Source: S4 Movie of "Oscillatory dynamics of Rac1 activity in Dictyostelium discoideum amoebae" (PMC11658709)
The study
The authors film where active, GTP-bound Rac1 is found in living, unstimulated vegetative Dictyostelium cells, in some experiments together with its effector DGAP1, and compare the recordings with a reaction-diffusion model.

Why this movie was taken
It is part of the basic description of active Rac1 in cells expressing only the Rac1 probe. The cell is of the AX2 strain and stably expresses DPAKa(GBD)-DYFP, a yellow fluorescent probe that binds specifically to Rac1-GTP; no drug treatment is described. The single panel shows this probe in greyscale, brighter where there is more probe signal. Each frame is a confocal section about 1 µm thick through a cell typically 5-10 µm thick. The clock at top left is in seconds and runs from 0 to about 378 s over 294 frames, so about 1.3 s per frame on average. No scale bar is visible in the frames supplied.

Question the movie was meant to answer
How is active Rac1 distributed around the edge of the cell, and does that distribution change over time?

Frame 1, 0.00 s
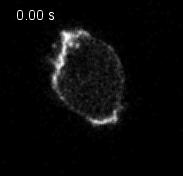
Rac1 is a molecular switch: exchange factors (GEFs) load it with GTP, GAPs trigger hydrolysis, and the active form sits on the inner face of the plasma membrane. In Dictyostelium, Rac1-GTP is known to drive actin polymerisation through the SCAR complex and Arp2/3 at protrusions, and also to bind DGAP1, which with cortexillins helps organise the cortex away from the protruding front. The DPAKa(GBD) probe shuttles between cytosol and membrane, so a bright edge reports Rac1-GTP that is free to bind it; Rac1 already held by another effector may be missed. Because no attractant or drug is given, any pattern must arise largely from the cell's own feedbacks, and the movie asks whether that pattern stays put or moves.

At the start, this cell is already polarised into two separate active domains. A long one covers one flank and an angular, ruffled end, while a shorter arc occupies roughly the opposite end. The cortex between them carries only faint probe, and the cytoplasm is dim. The uneven outlines of both domains suggest actin-driven protrusion, though actin is not labelled. Puncta just inside the larger domain are probably membrane folds or nascent endocytic structures. One frame cannot show which domain is growing, shrinking or travelling.

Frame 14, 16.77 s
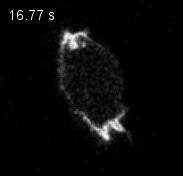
The cell is redistributing active Rac1 from its flank to its two ends. The long flank domain fades over the interval, most clearly after about 7 s, and that edge moves slightly inward. There, GTP hydrolysis is probably outrunning GEF loading, although capture of Rac1-GTP by an effector such as DGAP1 would also hide it from the probe.

Meanwhile the opposite, smaller domain lengthens along the neighbouring edge. From about 5 to 12 s it pushes out two blunt lobes with a concave notch between them, and the cell becomes longer and narrower. This fits Rac1-driven branched actin assembly, perhaps with the two domains sharing a limited Rac1 pool. Overlapping membrane may exaggerate the lobes' brightness, but not the domain's spread along the smooth edge.

At the other end, Rac1-GTP persists on ruffles that fold inward and then arch over a dim space. This strengthens the endocytic reading of the earlier puncta, probably a macropinocytic cup, though its closure is not shown.

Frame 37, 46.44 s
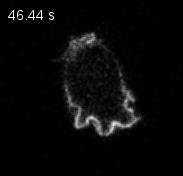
The cell is resolving its two-ended state in favour of one broad front. The lobed domain widens along both sides and keeps adding protrusions: its outer lobe swells and the adjoining side buckles by about 27–31 s, then a new lobe grows from the formerly smooth edge between about 36 and 46 s. Probe stays continuous through tips and notches alike, so Rac1 activity is not confined to outward-curving membrane. Positive feedback, with GEF loading of Rac1 at the domain margins, probably drives the spread; the peak signal falls as the domain lengthens, which could reflect a limited pool, less membrane overlap or bleaching.

At the opposite end, the inner folds lose signal by about 27 s, leaving a cap. This then condenses into a blurred knot, and by 46 s it is weak and diffuse beside a thin process, probably a retraction fibre. Rac1 inactivation and retraction fit, though folds leaving the focal plane could contribute. No internalised vesicle is evident, so macropinocytosis there remains unproven.

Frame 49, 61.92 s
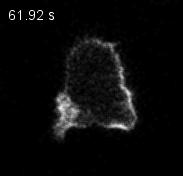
The single broad front is splitting: active Rac1 is lost from its middle and kept at its two corners, so the merger described earlier was only temporary. The central lobes dim from about 51 s and flatten into a shallow, nearly unlabelled edge by 62 s. Local GTP hydrolysis, perhaps by GAPs recruited after activation, or sequestration by an effector could cause this.

One corner pushes out a protrusion between about 49 and 54 s. Its signal fills an area rather than tracing a line, probably because the section grazes a thin, folded sheet of membrane; this need not mean more Rac1-GTP per membrane area. The other corner keeps a sharp domain that extends up its flank to the old end, while the flank above the protrusion fades. On the sharply labelled flank, a fold looks like a closed ring near 52 s, then blurs and disappears, so vesicle uptake is again unproven. The old end smooths into a weakly labelled cap with its former knot dispersed, but its edge no longer draws in. Loss of visible Rac1-GTP there is therefore not accompanied by further retraction.

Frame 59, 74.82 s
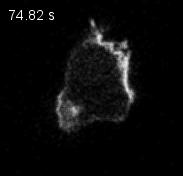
The cell is shifting its main Rac1-GTP domain along the flank, away from the former front and back toward the old end. The front corner beside this flank loses probe by about 66–68 s, and the domain's trailing boundary then climbs the flank as the corner rounds and draws in. Meanwhile the domain brightens and its leading boundary advances over the old end. Activation at one margin with inactivation behind would give such a travelling domain, though effector capture could also hide Rac1-GTP at the trailing side.

From about 68 s, spikes and folds erupt along it, and by 71 s a thin process projects from the old end. It extends beyond an edge that has not retreated, so it is probably a filopodium rather than a retraction fibre. The old end, which had stopped withdrawing, is thus reactivating.

The opposite corner dims and pulls in, leaving a labelled rim and an inner patch, brightest near 71–72 s: a fold or endocytic structure, unresolved.

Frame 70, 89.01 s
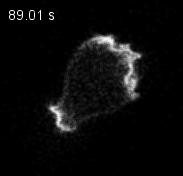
The cell is returning to two opposed Rac1-GTP domains, but on a new axis: the line joining them now lies roughly 70° from the one at the start. The large domain still occupies the flank and old end, but its trailing boundary has nearly stalled, so the travelling I described was not sustained. The unlabelled corner beyond it flattens into a smooth, weakly labelled edge, probably drawn in by the cortex.

The fading opposite corner recovers instead: its inner patch disperses by about 84–86 s as the rim sharpens, brightens and pushes out a small spike from about 82 s. Renewed GEF loading probably drives this, though membrane tilting upright in the section could add to the sharpening. No vesicle is seen moving inward.

At the old end, the thin process bends over and lies down along the edge by 79–80 s. A second, separate rod appears beyond that end at 80 s, with only a trace of a link to the cell, and is gone by 84 s. It is probably another protrusion, joined to the body outside the section. A bright knot at the nearby edge from 84 s then spreads into an arc. Looped folds along the flank come and go, as expected for ruffles, without clear uptake.

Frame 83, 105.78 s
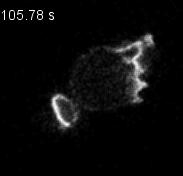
The cell is sharpening its two opposed Rac1-GTP domains into competing fronts. The old end loses probe from about 94 s, and by 106 s its arc is a weakly labelled, rounded edge. GTP hydrolysis or effector capture there leaves the large domain confined to the flank and the corner between flank and old end. That corner pushes outward from about 98 s, ending in a bright tip, while spikes erupt along the flank, consistent with Rac1-driven actin assembly. The triangular loop at its base could be folded membrane or a cup.

At the opposite corner, spikes give way by 98–101 s to a smooth, bright rim. The lobe then gains a fainter inner border, forming a closed outline by 106 s, with signal strongest on the outward face. Its interior resembles cytoplasm, so this is probably a pseudopod joined to the body outside the section, rather than a macropinosome. A patch beyond this lobe at 92–101 s is probably another out-of-plane protrusion.

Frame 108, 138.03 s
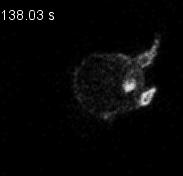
The cell is dismantling both fronts in this section, and the small one goes first. The opposite lobe loses its outward bias, becoming an evenly labelled ring that shrinks by 116 s, blurs by 121 s and is gone by 128 s. This fits a pseudopod retracting or lifting out of the section.

The flank stays bright and ruffled until about 121 s, then dims sharply by 128 s, shrinks to a short line by 133 s and is nearly unlabelled by 138 s. The body rounds and its cross-section shrinks by about a fifth, while a thin, more even rim appears. Loss even without a rival argues against simple winner-takes-all competition; local GAP activity or effector capture probably contributes. The shrinking section, however, means that part of each front may have moved out of view.

That caution is strengthened by bright Rac1-GTP patches that appear outside the outline, beyond one flank corner at 117 s and the other at about 132 s. They are new in this plane, and are probably protrusions joined to the body above or below. The first brushes the corner and ends as a ring with a tapering process. The triangular loop left an inner spot, separated from the front by cytoplasm at 111–116 s before fading: a small macropinosome candidate, without visible scission. A larger patch inside the former front at 138 s could be a cup or folded membrane.

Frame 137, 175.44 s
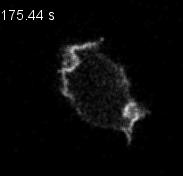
The cell passes through a low-activity interlude and then rebuilds two opposed Rac1-GTP domains, turned about 90° from the 89 s axis and within about 25° of the original one. At 144–151 s it is rounded and its section at its smallest, with the corner protrusions dimming and only a weak rim. The new state is seeded early on one side: a small patch, present on the lower edge by about 140 s, widens into an arc by 148–151 s. This domain then shifts to the nearby corner, which ruffles by 169 s as the cell elongates. From about 155 s, the long-quiet side opposite the former flank front gains probe too. By 169–175 s it is a ruffled front with a deep notch and a long, thin projection. Local positive feedback, perhaps freed from recent inhibition, could explain reactivation of the quiet side.

Inside the former front, the patch disperses, then returns at 152 s as two very bright, adjoining rings, the inner one clear of the cell edge. By 163 s a single ring lies against the edge, and it is diffuse by 169 s. These are good macropinocytic candidates, since cups in Dictyostelium carry active Rac (PMC5154761), but closure and folding out of focus remain indistinguishable. Another ring appears at the new corner.

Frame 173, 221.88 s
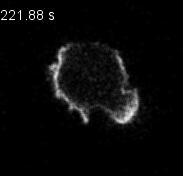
The cell is holding two opposed Rac1-GTP domains on a nearly steady axis and remodelling both, rather than letting one win. The ruffled side is smoothing: its deep notch crumples into folds by 191 s and leaves an inner patch that is gone by 206 s, when the domain is an even arc. Membrane unfolding fits, and no vesicle is seen moving inward. Activity then spreads along the lower edge, ending in a tip that lengthens by 222 s, probably through GEF loading at the domain margin.

At the opposite corner, the ring fills in, reappears as an outer loop at 191 s, and is an open hook by 199 s. This favours folded ruffles over an internalised macropinosome. The corner then broadens into a pseudopod led by strong probe; its diffuse inner signal at 222 s probably comes from sloping membrane. Weakly labelled concave cortex separates the two fronts, perhaps stabilised by DGAP1–cortexillin.

A third region activates while both fronts persist, weakening simple competition for a scarce Rac1 pool. It begins by about 187 s as a diffuse patch at the cell's far end, near the dissolving thin projection, and is strongest there at about 203 s. It then fades at that end as the flank above the pseudopod gains probe up to 222 s, so this domain travels toward the pseudopod.

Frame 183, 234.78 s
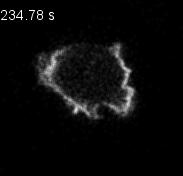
The cell is expanding both Rac1-GTP domains so that they now face each other across its body. The third active region has not become an independent front. From about 228 s its probe strengthens along the flank and runs into the pseudopod's domain, and by 231 s its far end pushes out a small corner. The pseudopod itself shortens and its diffuse interior resolves into a sharper edge, so Rac1 activity persists while the protrusion retracts or leaves the section.

On the opposite domain, a small bud swells by 224 s into a strongly labelled protrusion. It then spreads into a fainter, diffuse sheet by 231–235 s as the cell body bulges in behind it. Rac1-driven branched actin probably pushes out this lamella; its fading could reflect inactivation or a thin sheet tilting out of focus. Near the long tip, further folds and a spike appear.

The far edge and the narrowing notch stay weakly labelled, so local inhibition, possibly by GAPs, probably keeps the domains apart.

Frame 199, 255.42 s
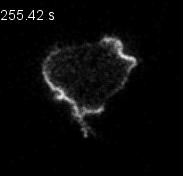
The cell is moving one Rac1-GTP domain along its flank, away from the pseudopod and toward the far edge. Probe disappears from the pseudopod first on its notch side, while its outer side stays strongly labelled until about 239 s. By then the pseudopod has already made roughly 40% of its withdrawal since 222 s. The remaining probe falls between about 239 and 243 s, and the bulge keeps drawing in at a similar pace until it is a straight, weakly labelled edge at about 249 s. Loss of visible Rac1-GTP and retraction therefore overlap, and only the final part follows the loss. GAP-driven hydrolysis alongside cortical contraction would fit; effector capture could also hide Rac1.

Ahead of this loss, the small corner swells into a strongly labelled lobe that spreads over the previously quiet far edge. A spike erupts beside it at about 242–245 s and blunts by 255 s. Activation ahead with inactivation behind again suggests a travelling domain.

On the opposite front, the diffuse sheet gives way to a smooth rim. The spike near the tip lengthens until 245 s, opens into looped folds by 249 s, then thins and dims. This favours a folding sheet over a filopodium; paired membranes probably exaggerated its brightness.

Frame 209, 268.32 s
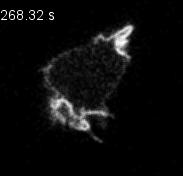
The cell is concentrating active Rac1 at its two ends, on an axis now almost perpendicular to the one held at about 195 s, and each domain builds folded membrane. The front opposite the former pseudopod loses probe along its outer flank, while the ruffle beside the thin process grows. It projects by 258 s, thickens by 262 s, then curves around a deepening, Rac1-GTP-rich concavity. A second fold appears at the process's base by about 264 s, and by 268 s the two nearly enclose a dim space. Because this space lies outside the continuous cell edge, a macropinocytic cup fits well: in Dictyostelium, active Rac helps drive actin assembly in cup walls. Closure and uptake are not shown, and colliding ruffles remain possible.

At the other end, the domain hardly advances, so the travel I described has stalled. Its stepped edge instead folds into a notch from about 262 s and extends a finger by 268 s, with overlapping membrane probably adding brightness. The long process persists as a thin, straight rod, reopening the filopodium interpretation, though an edge-on sheet is possible.

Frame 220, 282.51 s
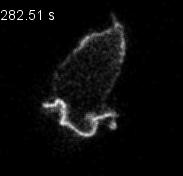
The cell is opening its cup-like folds and strengthening the Rac1-GTP domain there, while the opposite domain weakens and spreads. The outer wall of the fold breaks down to an isolated bright spot by 271 s, which drifts away from the cell and fades by 282 s, so the enclosed space opens to the medium. The likely macropinocytic cup I described therefore did not close in this plane: it was either abortive or a pair of transient ruffles. Its inner wall persists as one sharp Rac1-GTP line that ends abruptly at nearly unlabelled flanks. The neighbouring fold meanwhile swells into a rounded, cytoplasm-filled lobe, probably pushed out by branched actin, and the thin process beyond it disappears.

At the other end, the notch shrinks to a bright inward spot by 276–277 s, then vanishes without moving inward, which favours unfolding over uptake. The finger becomes a tapered end whose signal falls by 280 s as the adjoining flank gains probe. Less membrane overlap probably explains part of the dimming, with local inactivation the rest.

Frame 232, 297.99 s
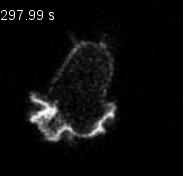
The cell is resolving its two-ended state into a single Rac1-GTP-rich front and a retracting rear. At the front, the corner below the short lateral process buds outward from about 285 s and by 295 s has widened into a lobe with cytoplasm behind its labelled rim, as expected for Rac1-driven branched actin. A deep V-shaped cleft now separates lobe and process. Probe is strongest at its apex, where closely folded membranes probably add to real Rac1 activity; this could be another macropinocytic cup, but it is open.

The neighbouring rounded lobe flattens as its inner patch disperses by 293 s, favouring unfolding over uptake. A detached patch beyond the other corner opens into a ring by 293 s and is gone by 295 s, probably the tip of an arching, out-of-plane ruffle.

The opposite end loses its taper, rounds and draws in, one flank dimming by about 288 s and the other later. Rac1 inactivation with cortical contraction fits. Faint processes there at 298 s could be retraction fibres.

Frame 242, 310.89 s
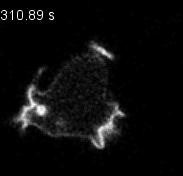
The cell is breaking up the single front I described and concentrating active Rac1 in three separate places. The middle of the front loses probe by about 301 s, and the neighbouring lobe dims and flattens by 311 s, leaving a smooth, weak edge. GTP hydrolysis or effector capture, followed by retraction, fits.

Both flanking corners stay active. One extends a finger until about 304 s, which then opens into two labelled walls around a narrow interior. At the other, the V-shaped cleft collapses into a bright knot and, by 311 s, a round spot on a labelled stalk. This is probably the pinched base of the cleft, perhaps a nascent endocytic structure, but it has not moved inward and scission is not shown. A thin process now rises beside that corner.

The retracting end also reactivates: its faint processes become a bright bar by 304 s, which lengthens ahead of the withdrawing body. This argues against their being just retraction fibres; the bar is probably the edge of a ruffle joined to the body outside the section.

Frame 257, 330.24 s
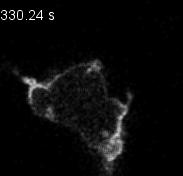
The cell is collapsing its three active regions back to two opposed Rac1-GTP domains, and may have completed an uptake event. The stalked spot at the cleft loses its visible link to the edge by about 317–320 s and is clearly inside the cytoplasm at 324 s. Its signal then drops abruptly at 326 s and, instead of moving deeper, the remnant shifts to the adjoining edge by 330 s, where a diffuse patch remains. A small macropinosome losing Rac1-GTP after scission, probably through GAP activity, would fit the separation and dimming. The return to the edge leaves open a membrane fold with an out-of-plane connection. A second, smaller spot appears just inside the third region at about 326–329 s.

The edge that held the first spot straightens, then loses probe from its lower half, while the concave side beside the thin process gains it, so the domain shifts around this corner.

At the opposite corner, the zigzag edge unfolds. Patches beyond it give way to a mesh-like, folded lamella at the tip by 328 s, probably actin-driven.

The third region's bar diffuses by 320 s and draws in with the body, supporting a ruffle that is now retracting.

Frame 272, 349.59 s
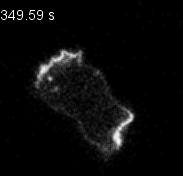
The cell is rebuilding its two opposed Rac1-GTP domains as sharp fronts, with weakly labelled flanks between them, on an axis that has turned back to within about 20° of the original one. At the process-bearing corner, Rac1 activity spreads along the concave edge. By 337 s folds fill this hollow as the process shortens, and by 341 s they form a convex, spiked front, consistent with positive feedback driving branched actin assembly. The former third region fades to a weak, rounded edge beside it.

Behind this front, a looped fold at 343 s encloses a dim space, then fades by 346 s to a bright spot with a faint outline, and leaves an isolated spot by 350 s. This could be a second small macropinosome or a collapsing fold; scission is not shown. The patch left by the earlier candidate stays labelled at the adjoining edge until about 346 s, which keeps a membrane fold as likely as a macropinosome.

At the opposite front, the mesh crumples into a zigzag at 341–343 s, then resolves into one sharp line as its tip loses probe and draws in, fitting local inactivation and retraction.

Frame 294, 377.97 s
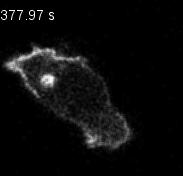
The cell is consolidating one Rac1-GTP-rich front and probably taking up fluid there, while the opposite domain fades. The spots left at 350 s are gone by 355 s. A new ring appears just inside the front at 359 s, becomes a bright spot by 364 s and dims to a trace by 373 s, as expected for a macropinosome losing Rac1-GTP, although moving out of focus is possible.

Beside it, tangled folds open into loops by 369 s. The front then advances as a smooth, cytoplasm-filled lobe, leaving a patch that becomes a bright ring well inside the cell by 378 s. This is now the strongest macropinosome candidate, though scission is unseen. The forked projection fades to a diffuse sheet and disappears, so it was probably a ruffle.

The opposite domain folds into a notch, then weakens from about 369 s to a dim rim with one brighter corner, fitting local inactivation. Over the movie, without external cues, the pair of Rac1-GTP domains has swung between two roughly perpendicular axes and back, twice, rather than wandering at random or circling steadily.

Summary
Rac1-GTP gathers in patches on the plasma membrane, where it is known to drive branched actin assembly through SCAR and Arp2/3. In this unstimulated cell, the patches coincide with ruffles, lobes and spikes, while weakly labelled cortex is mostly smooth. The commonest state is two opposed domains, and the line joining them swings between two roughly perpendicular orientations. The first pair held its axis until about 35 s, passed through one broad front at 46 s that split by 62 s, and re-formed about 70° away by 89 s. Both fronts then faded at 116–138 s. After a rounded, low-activity interlude (144–151 s), two domains stood near the original axis at 175–210 s. They turned almost 90° again by 268 s, partly as domains travelled along the edge at 203–255 s. A broad front at 298 s broke into three sites at 311 s, and two domains were back near the original axis by 350 s, one fading by 378 s. Positive feedback with delayed local inactivation, probably by GAPs, could produce this; capture by DGAP1, proposed to sequester active Rac1 (PMC13299636), could also hide Rac1-GTP from the probe.

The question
Active Rac1 is unevenly distributed: it usually occupies one to three broad domains, most often two roughly opposite ones, separated by weakly labelled cortex. The distribution changes over tens of seconds, as domains grow, split, shift along the edge, fade and reappear. Its larger pattern is an alternation: relative to the start, the axis lies about 70° away at 89 s, within about 30° at 175–210 s, about 55° away at 268 s (almost perpendicular to 195 s) and within 20° at 350 s. It turns back on itself each time rather than rotating steadily. The axis resembles itself most after about 170 s and is most different after about 90 s, so this is an oscillating pair of domains. The answer is partial for regularity, mechanism and generality. Only about two cycles are seen, and smoothed random wandering gives as strong a repeat in about 5% of trials. This is one cell and one optical section, overlapping membranes exaggerate brightness, and effector-bound Rac1 may be missed.

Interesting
First, the perpendicular alternation means that new activity tends to arise on cortex that has been quiet, between or beyond the old fronts. The cell's long axis follows, usually within about 15°. Vegetative Dictyostelium cells are known to show such shape oscillations, re-extending at right angles to the long axis, with 2.5–3.5 min periods reported for starved cells (PMC2581918). A slow inhibitor left by each front could explain it. My confidence is moderate for the pattern and low for the inhibitor, because the faded interlude coincides with a smaller cross-section and bright patches outside the outline. Longer volumetric recordings and optogenetic Rac1 activation on quiet cortex would test it.

Second, a bright Rac1-GTP ring lies well inside the front at 378 s, after a smaller ring had dimmed at 359–373 s. These are probably macropinosomes that keep Rac1 active briefly after closure. My confidence is moderate, because scission was unseen and an earlier candidate drifted back to the edge. Fluorescent dextran with fast 3D imaging would test for uptake, and GAP mutants would test what ends the signal.

Third, a pseudopod at 222–249 s made roughly 40% of its withdrawal while still strongly labelled, and continued at a similar pace after the probe fell at 239–243 s. Complete Rac1 inactivation may therefore not be needed to start retraction; contraction, or the lobe leaving the section, could begin it. My confidence is low, as this was measured once. Imaging the probe with F-actin and myosin II across many retractions, and prolonging Rac1 activity optogenetically, would test it.

